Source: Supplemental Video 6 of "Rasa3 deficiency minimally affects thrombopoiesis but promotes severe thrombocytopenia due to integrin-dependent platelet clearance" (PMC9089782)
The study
Rasa3 switches off the small GTPase Rap1, which controls platelet adhesion. Rasa3-mutant mice were already known to have low platelet counts. The authors study platelet production and platelet fate in these mice.

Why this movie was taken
EGFP-expressing platelets from R3hlb/hlb Cdg1+/- donors ("hlb"; Rasa3 point mutant, one copy of CalDAG-GEFI deleted) were transfused into a wild-type mouse. The supplement legend prints the genotype as R3+/+ but labels it "hlb", probably a typing error. The externalised spleen of the anaesthetised recipient was filmed by time-lapse two-photon microscopy, 18–24 h after transfusion. Green: transfused platelets (EGFP). Red: red pulp macrophages (injected anti-F4/80-AF594). Single panel. Red signal is present in the first frame and nearly absent in the last; the paper does not say why. Frame interval and scale are not given. Supplemental Video 5 is the companion with control platelets.

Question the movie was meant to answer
How do the transfused mutant platelets behave in the spleen red pulp, and where are they relative to the macrophages?

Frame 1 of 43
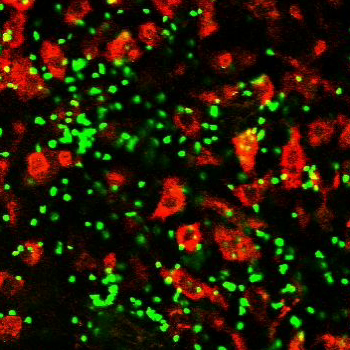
The red pulp of the spleen is an open filter: blood leaves its vessels, percolates through cords populated by F4/80+ macrophages, and returns to the circulation through venous sinuses. In other work, a sizeable share of normal platelets pools here reversibly, while macrophages engulf damaged or aged ones. Rasa3 normally keeps Rap1 off and so keeps platelet integrins inactive; CalDAG-GEFI opposes it by switching Rap1 on. Weakened Rasa3 should leave platelets prone to adhere, with loss of one CalDAG-GEFI copy partly offsetting this. The movie tests whether such platelets pass through, linger or are taken up in a wild-type spleen.

At 18–24 h after transfusion, abundant EGFP+ platelets occupy the pulp. Many are separate, in the unlabelled spaces between macrophages, while others form irregular clumps and a curved chain, which may be aggregates or merely crowded cells that the optics do not resolve. Numerous platelets touch macrophage borders or lie within their outlines, and a few macrophages show EGFP signal spread through the cell body. That could mean engulfed platelets, but overlap in depth or autofluorescence could look similar. One frame cannot separate retained platelets from passing ones; persistence at the same site will be the test.

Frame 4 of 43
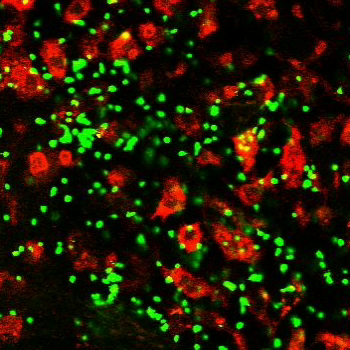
Most platelets in view are being held in the pulp rather than carried through. Separate platelets, the pair at a macrophage's edge, the large irregular clump and the curved chain all keep their positions and neighbours across these four frames. That passes the first persistence test, at least for this short, untimed stretch. Integrin-mediated adhesion favoured by weak Rasa3 could anchor them, but slow percolation or simple trapping in the cords would look the same, and normal platelets also pool here. Platelets moving fast in blood could be missed between scans.

The macrophages also stay in place. In the one with the strongest internal EGFP, the diffuse signal now resolves into several platelet-sized spots within its upper part. This makes ingested or tightly attached platelets more likely than autofluorescence, although no uptake is seen happening. Several platelets and macrophages fade or sharpen without shifting sideways, which fits slight focus drift rather than arrival or departure.

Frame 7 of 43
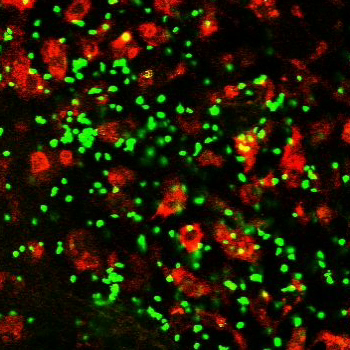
Retention continues, but not every platelet is fixed. The large clump, the curved chain and most separate platelets keep their places among stationary macrophages. However, a platelet touching the macrophage beside the large clump is at full brightness in frame 4 and gone in 5, and one in the open pulp above the clump goes the same way between 6 and 7, leaving only a faint trace. Their neighbours do not dim with them, so release into flow or tumbling out of the plane fits better than focus drift, which sharpens other platelets gradually. Neither is seen travelling. Within the clump near the upper macrophages, a short arm of EGFP separates into a body and an adjacent platelet, so its members may be only loosely joined.

The macrophage that lost the first platelet also loses a ragged spot bright in both channels, while another nearby gains a similar ragged spot and keeps it. These need not be platelets being digested or captured: signal in both channels could come from autofluorescent or iron-rich pigment, which red pulp macrophages accumulate by recycling red cells. In the macrophage with the most internal EGFP, the spots persist but look regrouped, which fits ingested platelets moving inside it, or a shifted optical plane. No platelet is seen entering a macrophage.

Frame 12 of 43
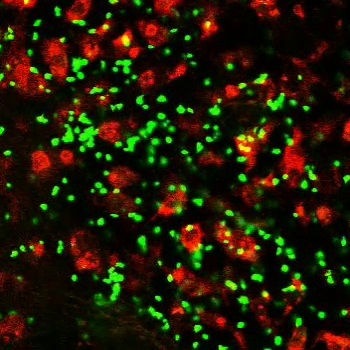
The mutant platelets remain held in the red pulp: most separate platelets and all the main clusters stay beside the same stationary macrophages, so the persistence test now holds over a longer stretch. The large clump opens into lobes with dark gaps, while blurred platelets between it and the pulp centre sharpen into a row, and the curved chain's free end dims. Such opposite changes fit drifting focus better than a cluster dispersing as another assembles. The large clump therefore looks more like several touching platelets than one fused mass, though slight loosening is possible.

The ragged dual-channel spot I described as kept has now vanished, while its macrophage remains and becomes easier to see. Similar spots come and go in the macrophage against the large clump, and one is lost from a lower macrophage. Brief, striped signals like these are poor evidence of platelet uptake; flickering pigment autofluorescence is more likely. By contrast, the platelet-sized EGFP spots within the most heavily loaded macrophage persist, supporting ingestion or firm attachment, probably begun before filming.

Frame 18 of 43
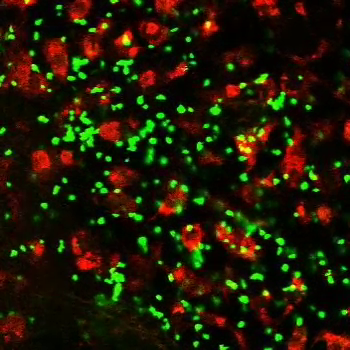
Retention of the mutant platelets now looks like a steady state. The large clump, the curved chain and most separate platelets stay beside the same stationary macrophages, with no clear net arrival or departure. The large clump keeps its lobes and gains no obvious members, so there is no sign of a thrombus growing by recruiting platelets, though the stretch is untimed. Stable adhesion or mechanical trapping in the cords both remain possible.

Local change is small. In the row near the pulp centre, the lower end breaks into more distinct platelets, while two blurred platelets just below it join into one elongated signal that persists. This could be slight shifting of loosely held platelets, but some platelets toward the lower edge blur at the same time, so focus drift may explain it.

The most heavily loaded macrophage keeps its internal EGFP spots, without clear gain or loss, so neither new uptake nor digestion is evident. F4/80 labelling remains strong enough to judge these contacts.

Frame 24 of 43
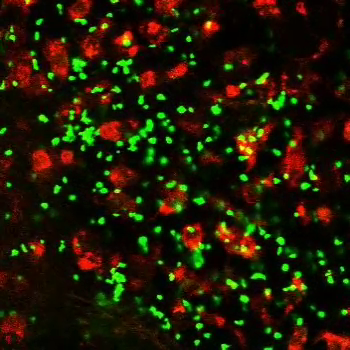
The mutant platelets stay lodged in the red pulp, yet at least one is free to sway. The large clump, the curved chain's upright limb and nearly all separate platelets keep their places beside the same stationary macrophages, and the clump gains no obvious members. A small platelet in the open pulp above the large central macrophage near mid-field moves sideways by slightly more than its own width between 18 and 22, and is partly back by 24, while its neighbours stay still. Focus drift cannot produce that lateral excursion. A loose tether in weak flow is likely, although a platelet rocking in a narrow space would look similar.

The elongated signal below the central row, which I described as two platelets joining, now separates again into two beads in place. The joining was therefore probably a focus effect or a loose, shifting contact rather than stable aggregation. A platelet beside an upper macrophage likewise changes from one spot to an irregular pair, without a visible arrival.

The most loaded macrophage keeps its EGFP spots, consistent with earlier uptake or firm attachment. Another macrophage's speckled signal flickers and is gone by the end, so it does not indicate platelet digestion. No new engulfment is visible.

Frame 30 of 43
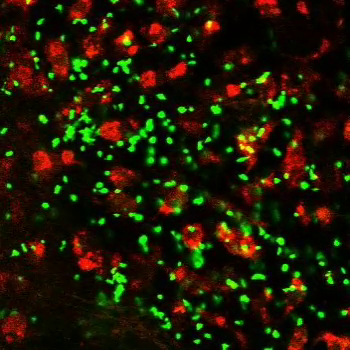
The mutant platelets remain held in the red pulp, with no clear net arrival or departure. The large clump, the curved chain's upright limb and nearly all separate platelets keep the same macrophage neighbours, and the clump neither grows nor disperses. The small platelet that swayed above the large central macrophage completes its return by about 27 and then rests where it began. Going out and coming back to the same point favours a tether or a confining space over free passage.

What else changes is mainly platelet outline. A platelet at the lower margin of the most heavily loaded macrophage goes from a short spot to a longer, tilted one without leaving, and another beyond that macrophage's upper edge lengthens in place. These discoid cells may be turning while held at one point, although a small focus shift could alter their profiles too. Firm spreading on a surface would be harder to reconcile with turning, but the optics cannot exclude it.

Inside the loaded macrophage, the EGFP spots become slightly crisper but keep their arrangement. That again favours platelets ingested earlier or firmly attached, with no visible uptake or digestion now. F4/80 labelling is still strong.

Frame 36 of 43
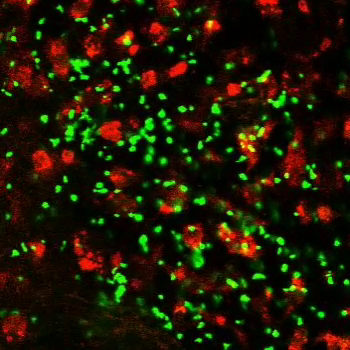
The spleen still holds the mutant platelets: the large clump, the curved chain's upright limb and nearly all separate platelets keep the same macrophage neighbours, with no clear passage or new aggregation. Beyond the upper edge of the most heavily loaded macrophage, the platelet that had lengthened now tips upright and shifts by about its own width between 32 and 34, then dims. Focus alone would not move it sideways, so it is probably swinging on a point of attachment and turning partly out of the plane.

In the open pulp left of that macrophage, a blurred, elongated EGFP signal resolves into a short column of separate platelets, while EGFP over a lower macrophage becomes more diffuse. These opposing changes, in place, fit shifting focus better than cells arriving or leaving.

The platelet at the loaded macrophage's lower margin changes outline again, from a long tilted body to a shorter one with a thin tail, without leaving. A tethered platelet turning about its attachment would do this, although a pulled membrane or optical section could look similar. Inside the macrophage, several EGFP spots separate more clearly but keep their overall arrangement. Discrete platelets ingested earlier, or firmly attached, remain likely; no uptake or digestion is visible.

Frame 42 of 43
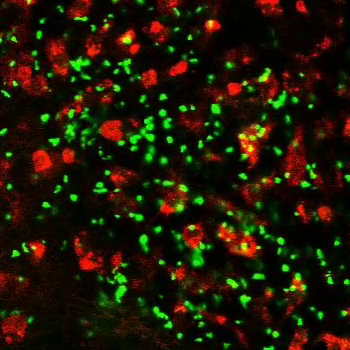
The spleen is still retaining the mutant platelets, and no arrival is established. In the open pulp below and right of the central row, a small platelet already present at the start shifts slightly, enlarges and becomes brighter from 38 onward beside an unchanged neighbour. It may be turning a broader face to view or rising into focus; nothing is seen travelling to the site.

Against the large central macrophage, the large clump breaks into smaller, dimmer beads, and two small platelets below it shrink to faint fragments. Shifting, loosely held platelets could do this, as could focus change; platelet breakdown is not established. The platelet at the loaded macrophage's lower margin moves slightly toward the cell as its tail fades and its body becomes compact. The tail's tip stays in one place while the body shifts, as expected of a platelet held by a fine strand. A closer attachment is possible, but engulfment is not shown. The macrophage's internal spots persist.

F4/80 labelling remains strong in this penultimate frame. Its reported near-absence in the last would therefore be abrupt, favouring a recording or display cause over macrophage loss.

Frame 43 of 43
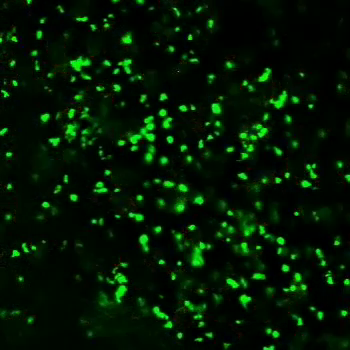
The spleen keeps its mutant platelets to the end: the upright limb of the curved chain, the central row, the remains of the large clump and nearly all separate platelets hold their places through the last step. F4/80 signal vanishes from every macrophage in this single step. Macrophages could not all leave without disturbing the platelets around them, and gradual bleaching or antibody loss would not be so abrupt. A recording or display change is likely, so the macrophages are probably still there; the companion control movie also ends on an empty frame.

Without that label, the most heavily loaded macrophage's site still holds discrete, platelet-sized EGFP beads, and EGFP remains over several other macrophages. This supports platelets ingested earlier or attached, though overlap in depth remains possible. A thin tail is visible again on the platelet at its lower margin, so that cell has probably not been engulfed. By contrast, the large central macrophage and several compact ones leave dark gaps, so platelet association is uneven among macrophages.

Overall, the movie shows sustained retention, many platelets outside macrophages, and no witnessed engulfment. In the control movie, platelets are fewer and many change places from one frame to the next, so the persistence seen here is not simply how every transfused platelet looks in the spleen.

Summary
The red pulp filters blood through macrophage-populated cords, where platelets can pass, pool, adhere or be engulfed. Weak Rasa3 should favour Rap1-driven adhesion, partly offset here by losing one CalDAG-GEFI copy. In other work, platelets with this genotype still spread abnormally widely on fibrinogen (PMC5290945). Real times are unknown, so only frame numbers can be given.

From frame 1, about 240 EGFP+ platelets or small groups filled the spaces between F4/80+ macrophages. Most stayed: after six frames about 91% of spots were still within a platelet width of their place, and after twenty about 81%. Much of the loss looks optical, because focus drifted throughout, fastest before about frame 12. Over that time the curved chain's free limb faded while the central row and a patch below a ring-shaped macrophage brightened; the large clump dimmed and broke into smaller groups by 43. A few changes were real movements or sudden losses: two platelets vanished in single steps (4 to 5, 6 to 7), one swayed out and back (18 to 27), and one tipped and shifted (32 to 34). One macrophage held EGFP spots from 4 onward. F4/80 signal vanished abruptly at 43, probably a recording or display change.

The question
The movie answers this largely. The mutant platelets are retained, singly and in clusters, mostly in spaces between macrophages. About a quarter lie over F4/80 signal, against 12% of random positions, but EGFP bleeding into the other channel may inflate this: their immediate surroundings are F4/80-rich about as often as random positions (9% against 8%). There is thus no clear evidence that macrophages collect most of them. One macrophage's spots suggest earlier ingestion or firm attachment. No platelet is seen being engulfed, and a single plane cannot prove internalisation.

The control movie behaves differently. It shows about 90 EGFP spots per field, and only about 58% remain in place after one frame and 32% after six, judged relative to the macrophages. Control tissue also moves more, yet mutant platelets keep place better even over spans with a similar change in the macrophage image. This supports abnormal retention. It remains one field of each kind, with unknown frame intervals and platelet doses, and it does not show whether integrin adhesion is the cause.

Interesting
1. Mutant platelets hardly exchange with their surroundings, whereas control platelets shift or disappear between successive frames. The difference in these two movies is clear; its attribution to Rasa3 is moderately likely. Matched intervals, equal circulating doses, several mice and integrin blockade or talin loss in platelets would test it.

2. EGFP load differs among macrophages: one holds many spots, and another below it holds several, while compact neighbours show almost none (24, 36). This could reflect different phagocytic states or access to blood flow. The unevenness is fairly certain in this plane; uptake is only moderately likely. Three-dimensional imaging with a lysosome marker or pH-sensitive platelet label, plus macrophage subtype markers, would test it.

3. Some held platelets move about a fixed point. One sways by more than its own width and returns (18 to 27), and one at the loaded macrophage's lower margin changes outline and shows a thin tail whose tip stays put while its body shifts (36 to 43). They may be tethered in slow flow rather than wedged. Confidence is moderate for movement and low for a tether. Faster, finer imaging with a plasma flow tracer, comparing control platelets and integrin blockade, would separate tethering from trapping.

